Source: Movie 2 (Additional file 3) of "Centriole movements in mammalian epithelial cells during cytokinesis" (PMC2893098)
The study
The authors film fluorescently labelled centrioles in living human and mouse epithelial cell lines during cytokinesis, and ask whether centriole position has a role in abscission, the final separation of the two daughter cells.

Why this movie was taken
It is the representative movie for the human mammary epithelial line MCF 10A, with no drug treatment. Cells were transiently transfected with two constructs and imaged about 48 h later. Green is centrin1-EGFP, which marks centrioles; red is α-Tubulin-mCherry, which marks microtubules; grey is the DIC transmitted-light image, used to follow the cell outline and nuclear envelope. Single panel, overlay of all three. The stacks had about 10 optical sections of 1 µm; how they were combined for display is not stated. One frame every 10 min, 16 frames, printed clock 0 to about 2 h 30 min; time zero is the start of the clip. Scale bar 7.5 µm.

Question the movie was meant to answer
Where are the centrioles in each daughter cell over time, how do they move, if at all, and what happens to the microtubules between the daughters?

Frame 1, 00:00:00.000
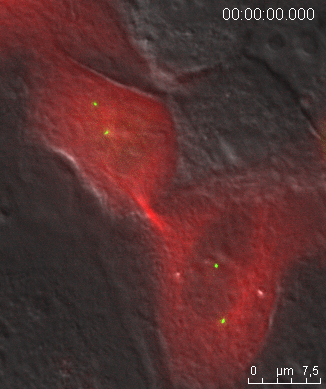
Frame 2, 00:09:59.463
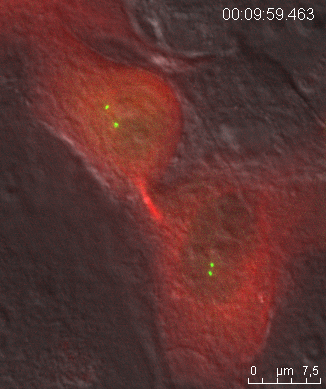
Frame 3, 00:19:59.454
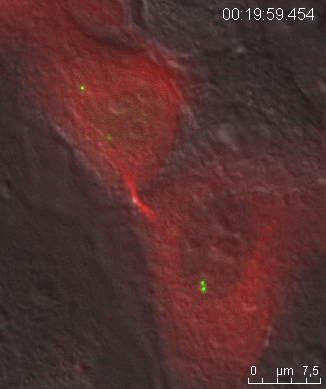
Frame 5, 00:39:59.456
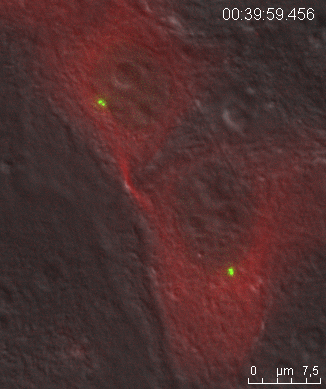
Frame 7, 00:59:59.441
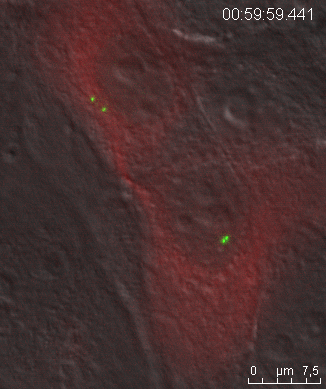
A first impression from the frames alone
Upper centrioles split and re-close along one fixed axis, roughly that of the bridge, while bridge microtubules persist. Seen: in the seven frames with a well-resolved upper pair (1-4, 6-8), the joining line keeps nearly the same tilt, within about 25 degrees by eye and roughly toward the bridge, although spacing varies from about 1.5 to 6 µm. Once the pair is compact (frames 9-14) its axis turns freely. The wide split in frame 15 runs lengthwise again. The lower pair, compact for most of the film, shows no such constraint: its axis is near vertical, then near horizontal, then vertical. The notes follow spacing and distance but not orientation. Inference: splitting may follow a microtubule track along the nuclear flank that leads into the bridge, making a close approach to the bridge a by-product of sliding on that track. Alternative: an elongated cell and nucleus simply leave room in one direction.

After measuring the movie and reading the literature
Separated centrioles line up along the cell's length
In one daughter of one dividing human breast cell, two centrioles repeatedly moved apart and together along much the same line beside the nucleus; the paper already shows this movement, and because cell edge, microtubules and bridge to the sister cell all point the same way, the cause cannot be told.

This rests on one daughter of one cell in one movie, and the test that matters, separating bridge, microtubules and cell shape as the cause, could not be run: the other movie would not decode, and Fig. 1A appears to be this same cell flipped vertically.

After a cell divides, the two centrioles in each daughter often part before the daughters separate. The first reader noticed that in the upper daughter they part and meet along nearly one line, pointing at the bridge.

That is seen. In 7 of 7 well-separated frames up to 70 min the line lies at 42-68 degrees below horizontal, while spacing ranges from 1.6 to 5.8 um. It is within 6 degrees of the bridge direction in frames 1-4 and 10-24 degrees in frames 6-8. The pair closes in frame 5 and reopens on the same line. In 4 of 5 compact frames (9-12) the axis turns through 35-129 degrees, more than localisation error gives; the fifth, frame 5, stays near the line. With the bridge gone, 2 of 2 wide splits are lengthwise again.

Why is less clear. In frames 4-8 a tubulin band runs down the nuclear flank into the bridge, and 4 of 4 wide pairs lie within 18 degrees of it. But in frames 1-3 the band is ill defined and up to 49 degrees off, a compact pair later lies across the band, and lengthwise splits return without a bridge. The axis fits the cell edge (mean misfit 6.9 degrees) as well as the bridge (6.4-8.9).

Lack of room elsewhere is not enough either. Random pairs placed within the cell outline would average 45 degrees off the bridge in frames 1-4, against 3.4 observed; in frames 6-8 the contrast is weaker (42.5 against 16.5), and beside the nucleus room explains more. Step directions do not settle it: 11 of 14 follow the axis relative to the bridge, 8 of 14 in raw coordinates. Frames are 10 min apart, projected and not independent.

The paper already describes centrioles travelling along the nuclear envelope toward the bridge and back by the same path, or along microtubules. Fig. 3 is this movie, and Fig. 1A plots this daughter's lengthwise tracks. It does not measure pair orientation. I judge this a real restatement of described movement along a microtubule-rich flank. Sliding, motors and a bridge-specific track are untested.

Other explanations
1. A track directed at the bridge sets the axis (about 15%). For: f1-4 pair 1-6 deg from the bridge line, better than random placement in the cell outline. Against: mean misfit over 7 frames is no better to the bridge (6.4 deg to its segment, 8.9 to the line toward it) than to the cell edge (6.9); misfit grows to 10-24 deg in f6-8 while the bridge persists; lengthwise splits return without a bridge.
2. Free motion limited only by available room (about 10%). For: at 3.5-4.3 um (f6, f8) only 17-31% of random placements fit outside the nucleus, and 33-59% of those are within 25 deg of the bridge line; f7 is as expected by chance (0.29). Against: the outline null in f1-4 and f16 above; it fails unless centrioles are already confined to the flank.
3. Inherited division axis or too few independent samples (about 13%). For: tightest in the earliest frames; naive p=2.5e-5 becomes 0.18-0.03 for 2-3 independent axes. Against: spacing closes to 0.4 um in f5 and reopens on the same axis.
4. Artefact (about 2%). Unknown stack combination hides depth. Against: spots far above noise, Fig. 3 shows the same layout, and a relative axis ignores translation drift.

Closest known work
Nearest: PMC2893098 (source, opened). Same cell, same movement along nuclear envelope and microtubules toward the bridge and back; left over as new is only the joining-line angle and its loss when the pair is compact. PMC2850381 (passages opened): dynein/BICD2 hold separating centrosomes to the nuclear envelope, with Eg5 pushing them apart; G2/prophase, not daughter centrioles. PMC6400558 (passages opened; abstract): Hook2/dynein in G2 nuclear anchoring and in cytokinesis; the search for 'centriole' showed no pair-axis data. PMC2809749 (passages opened): centrosome/midbody tubulin cofactor, no pair-axis data. PMC4365978 (opened, no match in the short text). Piel et al., cited by the source for one centriole moving to the bridge and back in 90% of HeLa cells, was not available to open.

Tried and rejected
Shape alone, first favoured, was narrowed after the outline null: seven wide frames average 9.0 deg off the bridge line against 43.9 simulated, naive P=4e-5, and P=0.017-0.025 for two frames (f1, f6 or f3, f8; chosen by hand). These P values treat frames as independent and the outline is a threshold mask; the flank null in a check uses a hand-placed nucleus and was not run for f1-3. Band tangent is unusable in f1-3 and f15-16 (coherence 0.18-0.33). Step directions are not decisive: raw closing steps f4 to f5 run 44 and 57 deg off the axis, 9 and 33 relative to the bridge, with swapped identities possible. Lower pair rejected as a matched control: mostly 1 um apart or less. S1 undecodable. Literature searches found no pair-axis study in the titles and openings returned.

